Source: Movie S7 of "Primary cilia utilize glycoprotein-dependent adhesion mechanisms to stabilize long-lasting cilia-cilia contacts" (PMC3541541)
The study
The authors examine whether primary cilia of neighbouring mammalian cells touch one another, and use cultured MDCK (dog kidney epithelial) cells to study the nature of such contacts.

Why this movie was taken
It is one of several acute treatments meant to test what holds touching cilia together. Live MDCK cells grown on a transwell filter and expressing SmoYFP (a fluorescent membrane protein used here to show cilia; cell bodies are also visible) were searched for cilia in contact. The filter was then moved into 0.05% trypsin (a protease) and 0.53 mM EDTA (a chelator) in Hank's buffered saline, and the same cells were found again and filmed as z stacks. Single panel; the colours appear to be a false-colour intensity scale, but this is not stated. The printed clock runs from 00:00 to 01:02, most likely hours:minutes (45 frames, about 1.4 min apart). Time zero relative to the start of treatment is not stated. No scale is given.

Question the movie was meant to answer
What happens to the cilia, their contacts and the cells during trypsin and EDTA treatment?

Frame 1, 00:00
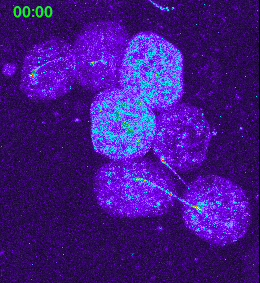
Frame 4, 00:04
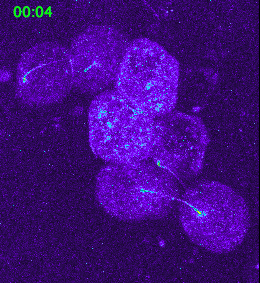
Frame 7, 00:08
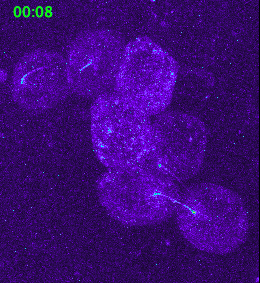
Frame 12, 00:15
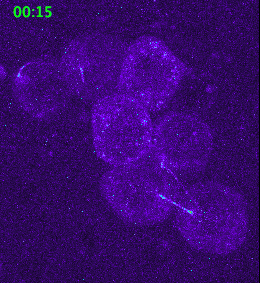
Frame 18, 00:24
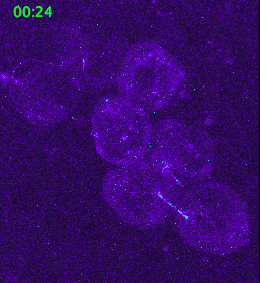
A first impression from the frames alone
Antiparallel cilia appear to slide past each other without losing contact. Frames: the ciliary bases come much closer, from the widest span at 00:00 to well under half of it by about 00:32. The SmoYFP line stays continuous and mostly straight. As the span shrinks, a thin strand appears past the lowest cell's base (briefly at 00:14, clearly from 00:29), and another appears over the neighbour from about 00:32. By eye, the link plus the strand across the lowest cell is roughly as long as the original span. Inference: length may be redistributed into tails rather than lost. Both shafts could already have overlapped along most of the gap at 00:00 instead of meeting only at their tips. A contact that holds laterally but lets shafts slide lengthwise would let joined cilia survive cell movement. Tilt in depth or extra faint cilia could mimic this.

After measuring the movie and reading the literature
Joined cilia may slide past each other
In the one linked pair of kidney cells measured, the joined cilia stayed connected in trypsin and EDTA while their bases came more than three times closer and faint strands later showed beyond both ends, which suggests, but does not prove, that the two shafts lie side by side and slip along each other.

Do two adhering primary cilia slide along each other as their cells round up in trypsin and EDTA? The evidence is one linked pair in one movie, seen only as a single-colour projection. Depth tracing, two-colour labelling and a mark on a shaft would decide it; none is possible here. One test that could be run came out against the simple version: strands beyond the bases do not measurably lengthen as the bases approach. On the left at frames 17-19, with the span already halved, a straight injected strand was recovered 12 of 12 times but none was seen; a curved-path test there had only 6-8 of 15 power. The right strand was absent at frames 20-22 (power 14/15) and clear at 23-25, although the span fell only about 6 px.

What is seen. The distance between the bright ciliary ends falls from 66.7 to 17.6 px by 00:32, then relaxes to 20-26 px, with the link still traceable until the last, very faint frames. Strands beyond both ends exceed null paths in three of four windows from frame 20 on each side. Link plus left strand is about 65-70 px, the original span; the right side reaches only about 56 px. The link brightens from 16-17 to 30-33 per unit length while a free cilium is roughly steady, but frames 1-2 already measured 29, so this is not a clean rise.

Reading. Shafts of constant length that overlapped from the start, were carried past each other by moving bases and stayed attached fit best, at about 50%. Ownership of the strands, relative shaft motion and cell rounding as the cause are inferred.

What competes. Linked cilia arch above cells, and one S9 pair swings into an arc in a single frame, so tilt can change span. All cell outlines shrink abruptly at frame 20, when the left strand appears. A third cilium lies near the right strand.

Other movies. None of four repeats the shortening. One S6 pair lengthens from 99 to 156 px while its middle dims from 128-148 to 57, but a free cilium also fades from 121 to 72, and peeling may contribute. Another S6 pair separates by about 01:45.

In print. The source paper reports overlap, zippering and persistence, not sliding. Axon zippering is the nearest outside relative; six searches found no sliding of adhered primary cilia.

Verdict. Large shortening with contact kept, and late strands, are real; sliding is plausible but unproven.

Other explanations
1) Tilt or an arch in depth explains most of the shortening, and the strands are ordinary overlapped tips seen when viewing changed: 25%. For: linked cilia arch high above cells in S8 (Fig 4B); one S9 pair switches from straight to a wide arc in one frame with bases hardly moved; strands appear near the frame 19/20 step and do not grow gradually. Against: the left bright end travels about 25 px across its cell in frames 1-19 with the outline little changed; the right strand is absent at 20-22, after the step, with power 14/15, so the step alone does not reveal it.
2) Strands are another cilium or surface folds: 12%. For: the third cilium lands close to the right strand. Against: the left strand leads away from it and ends without a bright base.
3) Bright ends are junctions of a zipped zone that shrinks by unzipping: 10%. For: Y-shaped peeling in S9 frames 47-60 and a moving branch point in S6. Against: the left bright end is continuous with the bright base in frame 1.
4) Shortening of the cilia by resorption: 3%. Against: strands carry the missing length on the left; the link does not dim during shortening after frame 3.

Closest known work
Nearest opened: PMC3541541 (source, read at length). Same cells and contacts; overlap grows by zippering. Left as new: lengthwise displacement within an established contact, if real.
PMC5478281 (opened, but only searched for 'sliding'/'slide'; one irrelevant hit; otherwise its abstract opening): axon shafts zipper and unzip by lateral adhesion. Same: adhered shafts whose contact length changes. Differs: axons, zippering rather than telescoping.
PMC3679542 (not opened, abstract only): Chlamydomonas flagella glide on a solid surface through membrane glycoproteins and transport motors. Same: adhesion permitting lengthwise motion. Differs: active, Ca2+-dependent, on a solid surface.
PMC12021028 (not opened, abstract only): ciliary glycocalyx and adhesion in Chlamydomonas; no cilium-cilium sliding in the part seen.
Six searches found no paper on lengthwise sliding of adhered primary cilia; they cover open titles and abstracts only.

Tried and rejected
Strand growth with shortening: tested by straight rays with injection and held-out curved paths with injection; not found. Early absence is untestable in most windows (power 0-13 of 15). First held-out run: left strand failed in the 20-28 px bin of 26-31 and beyond 12 px at 23-25; right strand passed to 36 px at 26-31. Straight-chord kymograph cannot follow curved strands. A bright spot on the link in frames 1-5 was not followable as a shaft mark. A 2:1 brightness test of overlap is invalid because SmoYFP falls steeply towards the tip. S6 fading control weakened the dimming result; its free cilium partly leaves the field or depth after frame 4, so the correction is rough. S6 trace failed twice on code errors, repeated in 38. S9 shows bending and peeling, not clear sliding.

